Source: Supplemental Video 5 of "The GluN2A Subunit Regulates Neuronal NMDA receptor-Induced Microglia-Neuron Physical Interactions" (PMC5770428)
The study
The authors use two-photon imaging of acute mouse brain slices to watch microglia, the resident immune cells of the brain, while NMDA-type glutamate receptors on neurons are activated, and ask what controls how microglia interact with neurons.

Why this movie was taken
It compares two regions of the hippocampus, CA1 (left panel) and the dentate gyrus, DG (right panel), under the same drug treatment. Slices are from CX3CR1-GFP/+ reporter mice, so microglia are green; neurons are not labelled. Images are maximum projections of z-stacks taken 50-100 µm below the slice surface, at room temperature. There are about 5 min of baseline, then 15 min with 30 µM NMDA in the bath; the label "NMDA" marks treatment. The printed clock runs from 00:00 to 00:20 (20 min, 21 frames, so about 1 min apart). Scale bar 25 µm.

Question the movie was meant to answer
How do the microglia and their processes look and behave before and during NMDA, and how do the two regions compare?

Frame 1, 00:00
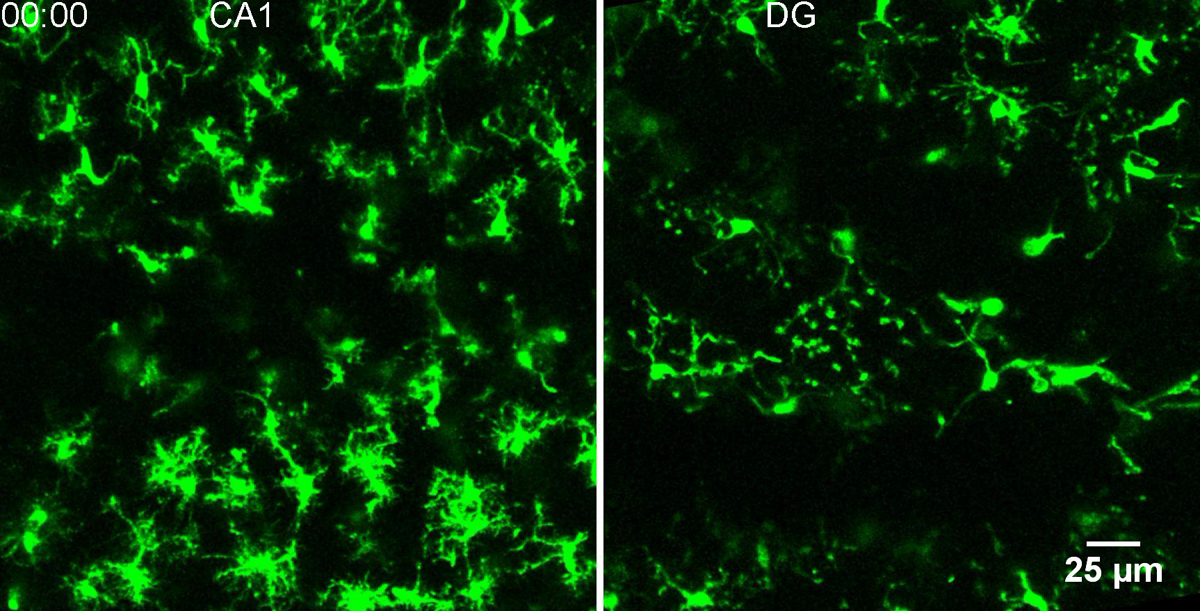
Microglia, the brain's resident immune cells, tile these two hippocampal regions, with GFP from the CX3CR1 locus filling their somata and processes. The neurons they patrol are unlabelled. The sparsely occupied band across CA1 is probably the pyramidal cell layer, and the emptier zones in DG probably include the packed granule cell layer, where neuronal bodies leave little room for microglia.

In other work, resting microglia constantly extend and retract fine processes to sample synapses and neuronal surfaces, and steer them toward ATP or ADP through P2Y12 receptors. Bath NMDA will drive cation and calcium entry into neurons. Any microglial response may therefore be indirect, relayed by a neuronal signal such as ATP, and the two regions may differ in sending or reading it.

NMDA is not yet on, so this is baseline. CA1 microglia are numerous and mostly ramified, many with short, bushy arbors around a compact soma. DG microglia are sparser and more varied: some carry long branches with beaded or bulbous ends, while a few are rounded or elongated with few processes. Detached dots there are probably process tips whose thin shafts are too dim to see. Slicing may already have altered some cells, and one frame cannot show motility.

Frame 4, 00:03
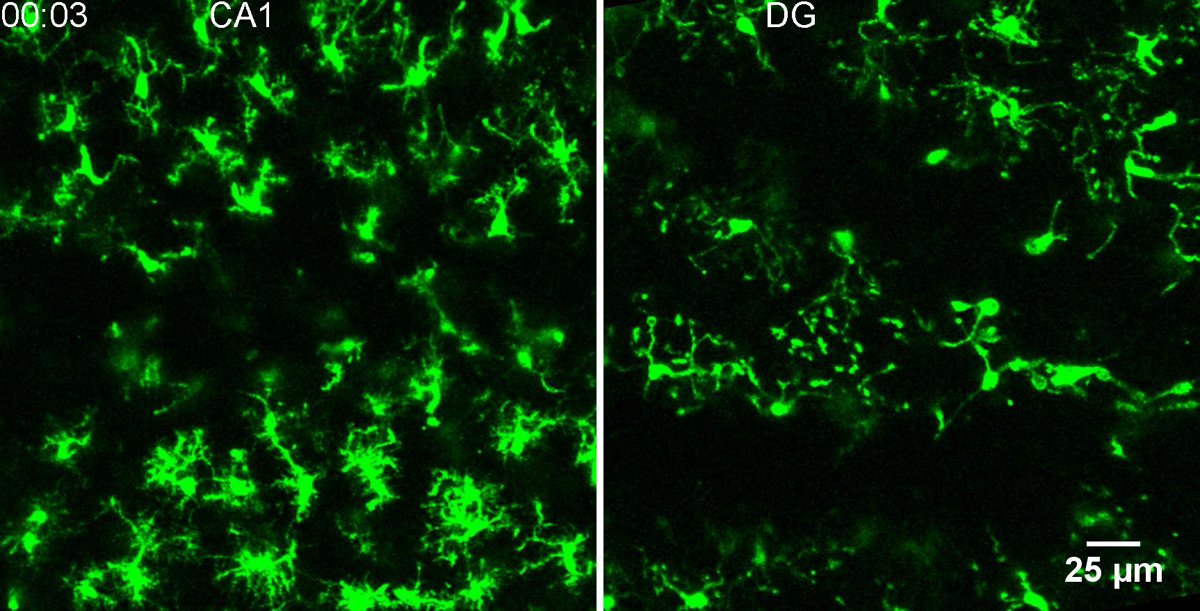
Microglia in both regions keep their somata largely in place while remodelling their processes without NMDA, so this is the baseline motility that any drug effect must exceed. The larger movements are in DG. An elongated cell withdraws its curved end, mostly within the first minute, and becomes club-shaped with a thin branch reaching toward its neighbour. A rounded cell's thin process becomes clearer and longer, a nearby tapered ending rounds into a bulb, and many detached-looking tips shift or lengthen into short threads, supporting the view that they belong to dim processes. CA1 arbors change only in fine detail.

Local actin remodelling probably drives these quick, uncoordinated extensions and retractions, though a process moving out of the imaged depth could also seem to shorten. Some DG swellings have dim centres. In other work, DG microglia engulf dying newborn cells in terminal pouches. These could be such pouches or vacuoles, but no engulfment is visible.

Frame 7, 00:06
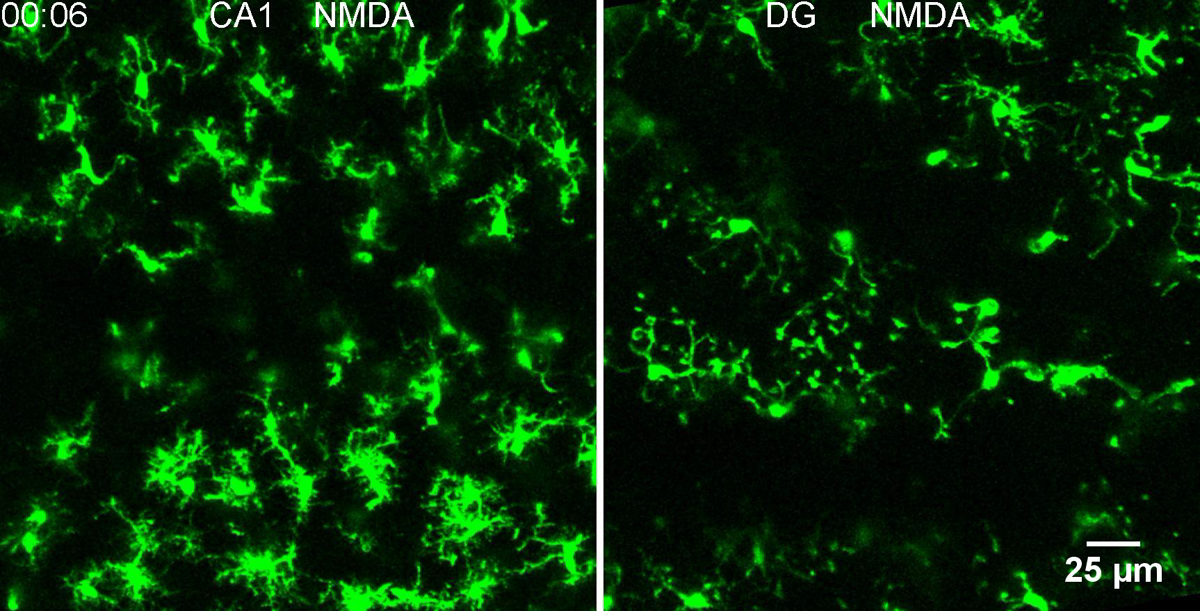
Microglia in both regions are still in their baseline pattern as NMDA arrives. The label appears only at 00:06, and neither CA1 nor DG shows a coordinated change: somata hold their places and CA1 arbors alter only in fine twigs.

The most telling DG event begins before the label. A ramified cell curls the bulbous end of one process into an open cup by 00:04, and the cup is nearly a ring, about 4 µm across, by 00:06. In other work, DG microglia enclose dying cells in pouches at the ends of branches (PMC4881984). This may be such a cup, but nothing marks a target inside it, so a process curling around empty space is also possible. A dim-centred swelling beside the elongated cell meanwhile loses its centre, so not every ring lasts.

Other DG processes also remodel independently. The branched cell's lower process turns from a club-like end into a forked tip by 00:05, and a rounded neighbour's long process fades, by retraction or by leaving the imaged depth. These are probably local searches rather than drug responses.

The drug must still diffuse into the slice and activate neurons, and any relayed signal must then reach the microglia, so a lag would be unsurprising.

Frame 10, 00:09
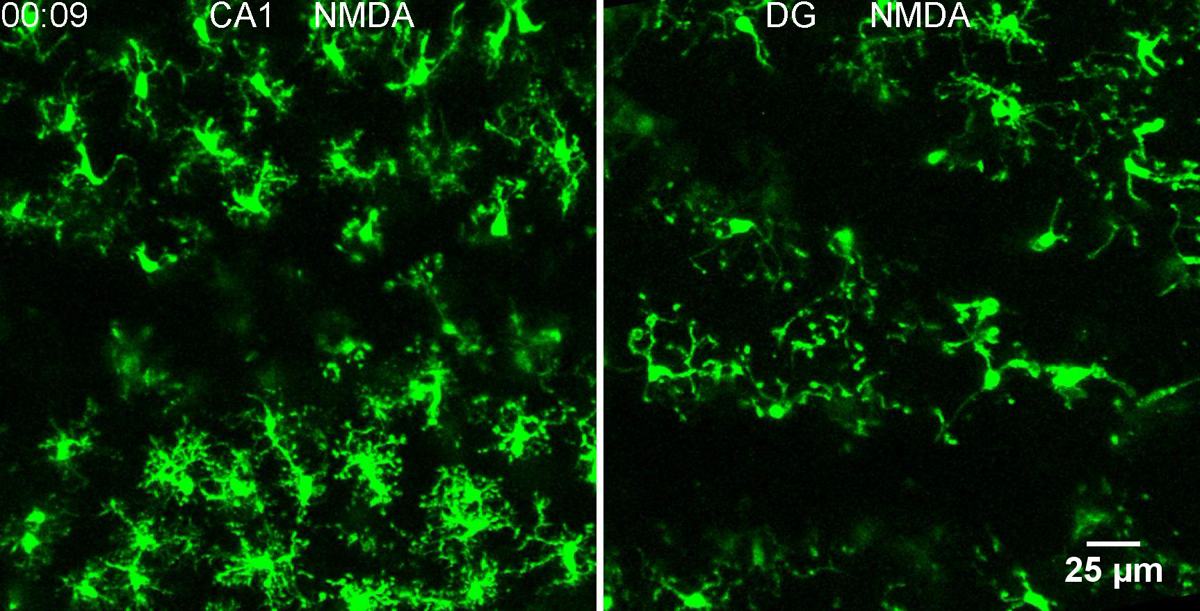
CA1 microglia now begin a coordinated response, while DG microglia show no comparable shift. The first sign is at 00:07, about a minute after the label: CA1 cells change more than in any baseline minute, and below the sparse band one cell sends a new process toward its neighbour while short tips appear at others. Small terminal swellings become plain at 00:08, and by 00:09 cells on both sides of the band carry many rounded tips around their arbors. Near that band, one branch end breaks up into a cluster of small bulbs. Somata stay put, so the cells are reshaping their processes rather than migrating.

A lag of about one minute to the first change and two to three to the bulbs fits drug entry followed by a relayed signal. In other work, neuronal NMDA receptor activation releases ATP that draws microglial processes through P2Y12 (PMC7840491). That probably applies here, though process beading from stress remains possible, and outward growth is still modest. A focus shift is less likely, because the tips themselves change shape across many cells.

DG tips, already bulbous at baseline, continue their piecemeal remodelling. The ramified cell's cup closes into a complete ring at 00:07, as expected of a pouch sealing, though its contents are unknown.

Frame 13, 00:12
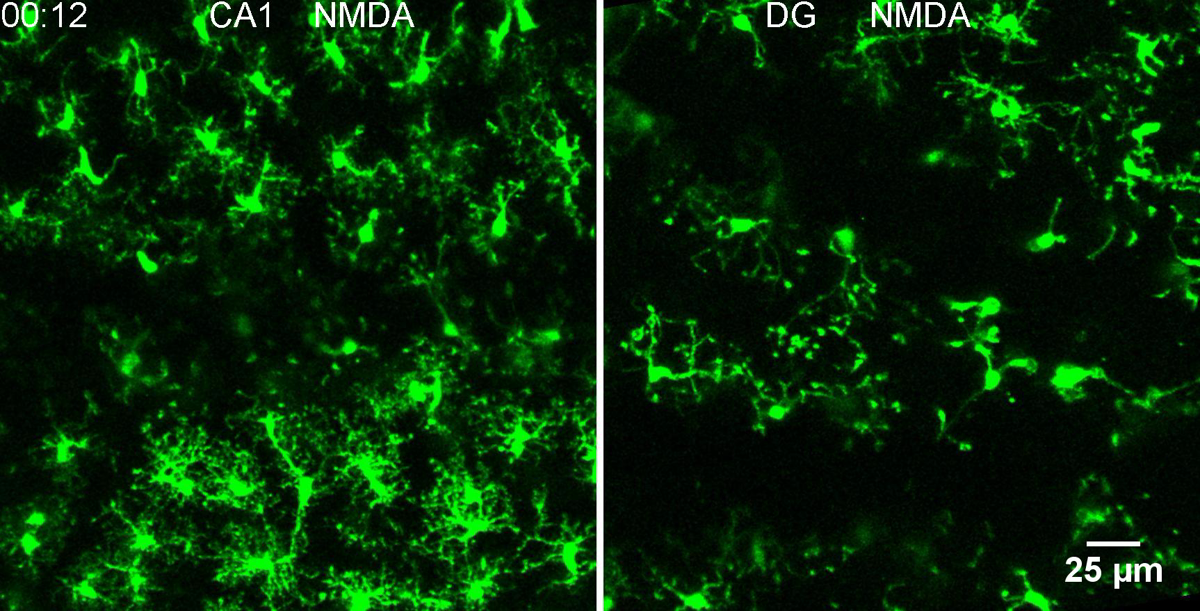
CA1 microglia move from forming bulbous tips to extending their processes. From 00:10 to 00:12 the tips spread outward and multiply, so arbors on both sides of the sparse band become wider, finer and more crowded: by 00:12 the labelled area has grown about a fifth below the band and a sixth above it compared with the moment NMDA arrived. Faint tips appear in the band itself. The cluster of bulbs near the band opens into a spray, with one thin branch lengthening. Some cells at its edge lose short, thick proximal branches as fine tips appear farther out, suggesting that membrane and cytoskeleton are being redeployed.

This outward travel weakens the stress-beading explanation. The processes spread widely rather than converging on one point, like the global process extension described after glutamate or NMDA, which depends on P2Y12 and differs from local convergence on dendrites (PMC5237828). The attractant is therefore probably released from many neuronal sites, perhaps as ATP, which this movie cannot test. Somata do not travel sideways, but a blurred CA1 cell in the band sharpens, so the tissue is starting to move through the imaged depth.

DG microglia show no matching expansion. Their bulbous tips keep rearranging locally, and the ramified cell keeps its closed ring. The weaker response could arise from neuronal signalling or from the microglia themselves.

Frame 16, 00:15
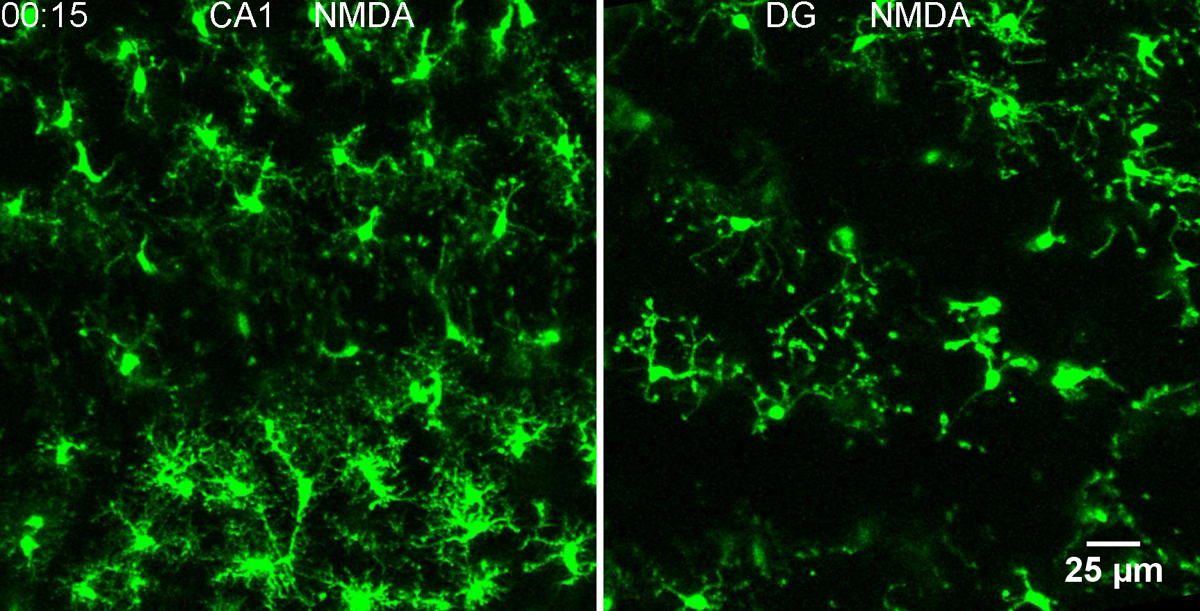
CA1 microglia now push thin processes into the sparse band, the probable pyramidal layer, so the response reaches the zone where neuronal cell bodies should be packed. From 00:13 to 00:15, faint threads lengthen there, many running across the band. The bulb spray near it dwindles while its long thin branch persists, and another thread appears beside that cell. Around the band, many arbors change from dotted to more continuous and filamentous. Bulbous tips therefore seem to be a passing stage of outgrowth, which further weakens the stress-beading explanation.

The shared orientation suggests that processes thread between pyramidal somata or follow their dendrites, but without a neuronal label contact is a guess. Continued spread into the band suggests that the attractant signal persists. Depth drift is a real rival for part of this: an oval cell body in the band comes into focus over the same minutes, so some threads may be revealed rather than newly grown.

DG microglia still show no broad expansion: one cluster of bulbs draws out into short, curved threads, while the branched cell's lower process thins behind its tip. The ramified cell still holds its ring, and new bulbous tips grow out beside it. This remains local remodelling, though a weak NMDA effect cannot be excluded.

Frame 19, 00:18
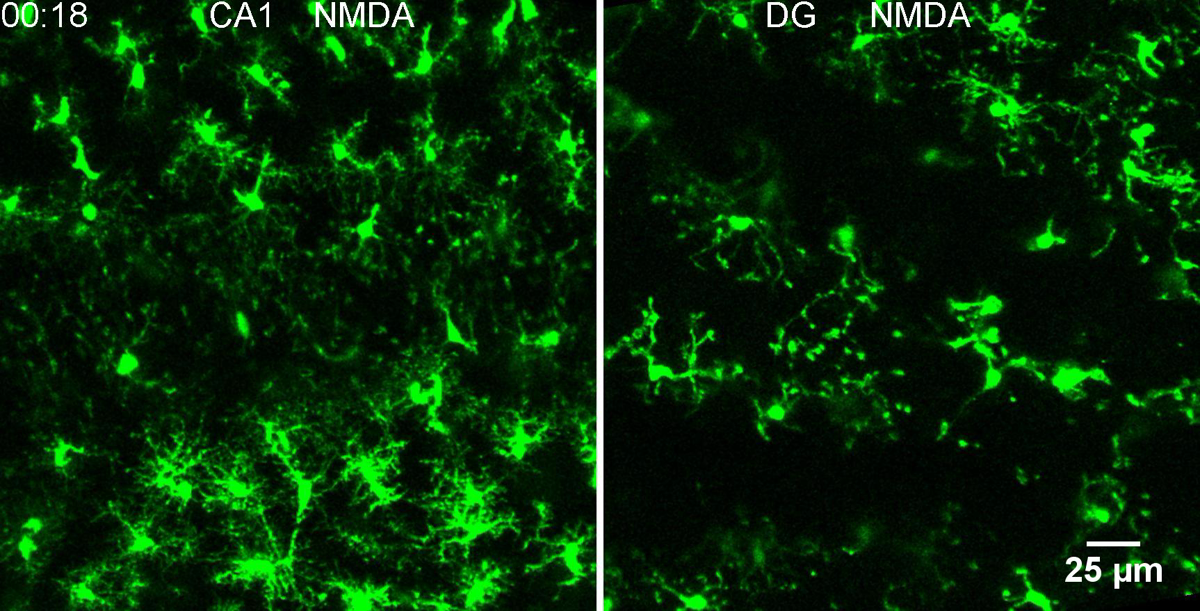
CA1 microglia continue to fill the probable pyramidal layer, where fine tips and short segments are denser by 00:17 to 00:18, notably below the somata at its edge. The two sides of the band now differ. Below it, the widened arbors hold nearly constant, so expansion there has reached a plateau while the attractant signal probably persists. Above it, the labelled area falls.

Tissue moving through the imaged depth probably explains much of that fall. At the upper margin one elongated cell dims at 00:16 and is nearly gone by 00:17, and another soma on that side fades at 00:17 to 00:18, while a rounded body brightens from 00:15 to 00:17 about 40 µm from the elongated cell. In the band a crescent-shaped cell fades to a thin arc, while the rounded and oval bodies that sharpened earlier stay bright. Somata cannot migrate that far in a minute or two, so these are different cells leaving and entering the stack, perhaps because NMDA-loaded neurons swell. Some apparent infilling may share that cause, and the long thread noted earlier fades.

DG microglia still do not expand together: one compact cell's process shortens by 00:17, and the curved threads look more beaded again. Bulbous and thread-like forms therefore seem interchangeable there. The ramified cell's ring is still visible at 00:18.

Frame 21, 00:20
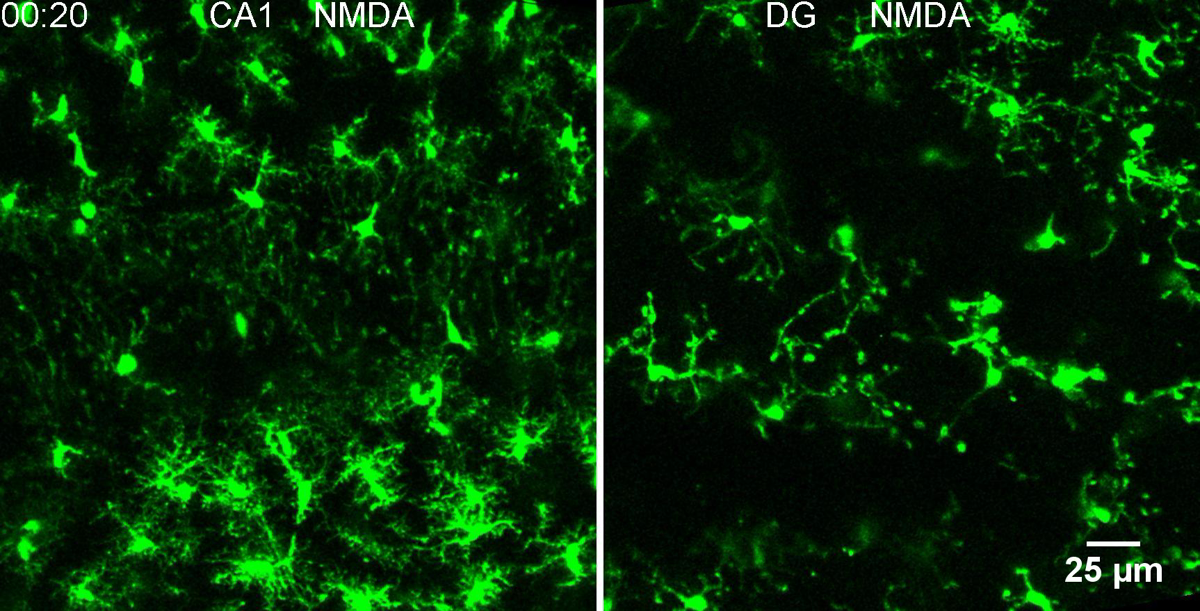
CA1 microglia end with fine processes still threading the probable pyramidal layer, where the labelled area has risen from about 26% when NMDA arrived to 43%. By 00:20 the threads in the band look longer and are more aligned across it than at any earlier time, which supports guided growth between neuronal bodies or along their dendrites. Arbors below the band keep their expanded state. Above it the labelled area has sunk back almost to its pre-drug level as somata leave the imaged depth, so that loss need not mean retraction. The crescent-shaped cell and one arm of a forked process also fade. The sustained spread suggests that the signal from NMDA-activated neurons persists, but without washout its reversibility is untested.

DG microglia remain active without expanding together. The beaded cluster draws out by 00:20 into a long, curved, nearly continuous process, and the compact cell's shortened process lengthens again. The ramified cell's ring loses its clear outline by 00:19 to 00:20, after about 12 min closed: a pouch may have collapsed, the process unfolded, or the ring tilted out of focus. These cells can therefore still extend and fold their processes, so immobility does not explain the missing response. Weaker neuronal release or poorer microglial sensing could, as could their sparser, already altered baseline state; one field per region cannot separate these.

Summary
Microglia patrol brain tissue by extending and retracting fine processes from largely stationary somata. During baseline (00:00-00:05), both regions do this locally. CA1 cells are numerous and bushy, while DG cells are sparser, more varied and already bear bulbous tips. The NMDA label appears at 00:06. CA1 processes begin to change at 00:07, carry terminal swellings at 00:08-00:09, and spread into finer, more crowded arbors by 00:12. Threads then enter the sparse band, probably the pyramidal cell layer, whose labelled area rises from about 26% at 00:06 to 43% at 00:20, with threads aligned across it. Below the band the expanded arbors hold from about 00:13. Above it the labelled area falls back after 00:13, largely as cells leave the imaged depth. DG microglia keep remodelling individually, without coordinated expansion. One curls a process tip into a ring, about 4 µm wide, that stays closed from 00:07 to about 00:18.

In other work, NMDA-activated neurons attract microglial processes through ATP and P2Y12 (PMC7840491), and the extension is global rather than converging on points (PMC5237828). The delay and widespread outgrowth here fit such a relay, but the movie tests neither molecule. In CA1, somata come into focus in the band from about 00:10 and others vanish from 00:16, so part of the apparent infilling may be tissue movement rather than growth.

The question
The movie answers the question partly. It shows clearly that, in these fields, CA1 microglia respond to NMDA with widespread process outgrowth and DG microglia show no matching response. Compare 00:00 and 00:06 (baseline form, with local remodelling), 00:09 (bulbous tips in CA1), 00:12 (wider CA1 arbors) and 00:15-00:20 (threads in the band). DG labelled area creeps up by roughly a tenth over the movie, without a step at NMDA. Companion movies from the same study help: glutamate also expands CA1 but not DG processes, and DG processes do converge on a laser injury, so DG microglia are not generally unable to sense and reach a target. That shifts suspicion toward the neuronal signal, or the way it is read, without proving either. The movie does not show whether processes touch neurons or whether the effect reverses. With one field per region, different starting states, depth drift in CA1 and no vehicle control, it cannot establish a general regional rule or exclude a weak DG response.

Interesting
1. CA1 threads align across the probable pyramidal layer by 00:20. Processes may follow apical dendrites or the gaps between somata. The alignment is fairly certain, its cause is a guess, and drift may exaggerate the density. A companion movie also shows filling of this layer with 15 min of NMDA but not with 4 min, which favours real growth under long exposure. Label pyramidal neurons and image deeper stacks with drift correction.

2. Bulbous and thread-like forms interchange. CA1 tips swell before the arbors become filamentous, and a beaded DG cluster becomes a long curved process by 00:20. Bulbs may be a reversible growth or search state, so a single image could mislead. I am moderately confident, since focus contributes. Image single processes faster with an actin reporter, with and without P2Y12 block.

3. A DG cell forms a cup at 00:04, before NMDA, seals it into a ring by 00:07, and the ring loses its outline at 00:19-00:20. DG microglia are known to engulf dying cells in such terminal pouches (PMC4881984). The ring is certain, its cargo a guess. Repeat with a dye for dying nuclei.

4. Several CA1 microglia lose short, thick proximal branches as fine tips appear farther out. They may redeploy existing membrane and cytoskeleton rather than add more. Confidence is low, because branches may leave the imaged depth. Measure branch volume and total process length in 3D with a membrane label.

